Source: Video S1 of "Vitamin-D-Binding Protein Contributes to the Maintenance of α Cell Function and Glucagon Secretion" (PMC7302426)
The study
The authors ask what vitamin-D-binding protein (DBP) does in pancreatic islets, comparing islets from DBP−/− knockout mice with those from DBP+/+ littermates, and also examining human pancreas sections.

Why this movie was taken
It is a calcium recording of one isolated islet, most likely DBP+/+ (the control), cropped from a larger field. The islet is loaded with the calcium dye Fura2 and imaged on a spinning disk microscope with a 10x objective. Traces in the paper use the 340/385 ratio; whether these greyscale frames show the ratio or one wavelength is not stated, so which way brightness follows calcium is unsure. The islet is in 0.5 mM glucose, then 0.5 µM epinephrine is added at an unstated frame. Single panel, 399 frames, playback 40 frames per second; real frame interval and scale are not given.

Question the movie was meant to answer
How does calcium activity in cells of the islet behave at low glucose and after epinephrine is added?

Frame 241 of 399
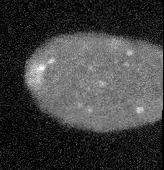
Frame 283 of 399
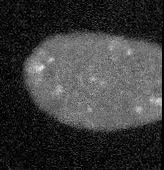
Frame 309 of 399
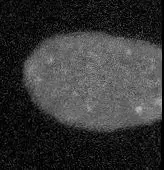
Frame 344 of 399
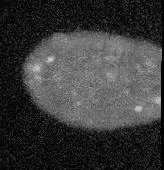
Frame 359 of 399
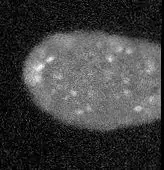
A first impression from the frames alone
The two shared rises recruit different regions, so they may have different causes. Seen: at 251-273 activity lies in the rounded-end group, the centre, the lower side, the upper margin and a small group at the cropped edge. The inner part of the cropped half, busy at frames 1-46, stays almost silent. At 359-376 several cells there are bright, and by position at least two match cells lit in the opening frames. The central cluster prominent at 262 is weaker in the second rise. The notes call the episodes similar because the counts match, but membership differs. Inference: the second rise is more islet-wide and re-engages the opening low-glucose population, while the first is regional. A stimulus reaching only part of the islet, a local paracrine brake on the cropped half, or different adrenergic sensitivity could each do this. The steady cell there stays sharp, which weakens focus loss, but tilt at other depths remains possible.

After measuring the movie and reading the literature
Two bursts of islet activity use different cells
In one mouse islet in low glucose, the first of two shared calcium bursts left most cells of one inner area silent, and 4 of the 8 cells measured there joined only the second burst, but why they were skipped is untested.

Limits first. When epinephrine was added is not recorded in the movie, and my attempt to match the printed traces to the movies failed (r about 0.4). The cause of either burst is therefore inferred, in one islet and one plane, without cell markers.

What is seen is solid. The islet begins busy, falls quiet from about frame 60, then has two bursts, with up to 63% and 73% of 30 measured cells active together. Randomly shifted traces reach 53% at the 95th percentile and 60% at the 99.9th. The first burst is uneven: the inner cropped half stays at its quiet level, 4.5-4.9% bright area, while centre and rounded side rise to about 11% in the same frames; it reaches 16% in the second burst. Of 8 cells in that inner area, 4 join only the second burst, 1 only the first, 1 both and 2 neither. All 4 had been active in the opening. The unevenness of the first burst survives correction for choosing the border (p=0.002). Sharpness of the steady cell and the tissue texture does not change.

The claim that the two bursts recruit different regions is weaker. Within the cropped half the switch is 5 cells against 1, p=0.22; in the inner area 4 against 1, p=0.38; the change across the islet has no gradient or clustering. Cells 50, 52 and 62 in the same half join the first burst. Overall overlap between bursts is what chance gives, so membership alone cannot show two causes.

The better argument for two causes is timing. Figure 3C draws epinephrine from about 82% of the recording and a jump near 87%. If that axis applies to this movie, they fall near frames 326-331 and 348-351, with the second burst (median onset 346). The first begins at 229-263. In the companion knockout islet only the late rise reaches the chance limit; the early one does not, and no regional pattern appears. Against this, mean brightness in both islets dips near frame 310, so an unrecorded solution event, or epinephrine arriving early, remains the main rival. I put the two-trigger reading at about 50%.

The source paper plots the late response but I found nothing on the first burst or on membership. That only a subset of alpha cells is active at low glucose is known. What is left as new is a cell-by-cell comparison of two bursts in one islet. Logged addition times and ratio traces from more islets would settle it.

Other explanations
1. Epinephrine or another solution change reached this islet near frame 235 and the second burst is a later phase or addition (22%). For: spots brighten, then mean brightness falls about 20% by frame 310, as if other cells were silenced; both islets dip then. Against: Figure 3C bar and jump; mmc3 shows no first burst above chance.
2. Both bursts are spontaneous recruitment with no different cause (13%). For: overlap at chance, 17 vs 16.8 of 30; 7 vs 3 switching, p=0.34. Against: late rise in both movies and the figure's bar.
3. A regional stimulus or paracrine brake on the cropped half during the first burst (10%). For: first burst uneven, scan-corrected p=0.002; inner area flat. Against: cells 50, 52 and 62 of that half join; no onset wave (p=0.53); change between bursts not regional (p=0.22-0.64); not seen in mmc3.
4. Focus, tilt, drift or contrast (5%). Against: checks. No z-stack, so a small tilt cannot be fully excluded.
Polarity: mean brightness rises in mmc4 and mmc5 presumably at the step to 17 mM glucose, so bright probably means high calcium; inference.

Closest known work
Nearest opened: PMC3471958 (passages): in mouse islets at low glucose some alpha cells are excited and others quiescent, about 20% not oscillating, with cell-to-cell differences in drug response. Same: only a subset is active at one time. Left as new: a cell-by-cell comparison of two successive shared bursts in one islet.
PMC11033163 (passages): 76% of alpha cells active at low glucose, heterogeneous; adrenaline used to identify them. Differs: no membership across bursts in passages read.
PMC13655181 (passages): heterogeneous alpha-cell oscillations in slices linked to neighbours. Differs: glucose ramp.
Hamilton et al. 2018, cited by the source for epinephrine, was searched for and not found; not opened.

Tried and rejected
Defocus of the cropped half and signal below contrast: not supported. Onset wave along the islet: none (p=0.53, 0.61). Regional difference between bursts: not significant by five tests. Preferred re-engagement of opening cells in the second burst: 18 vs 16.8, p=0.24. Trace-to-movie match: failed. My earlier statement that mmc3 has two weaker rises is withdrawn: its first is within chance. A check was a script error. Searches found no paper comparing membership of successive alpha-cell bursts.

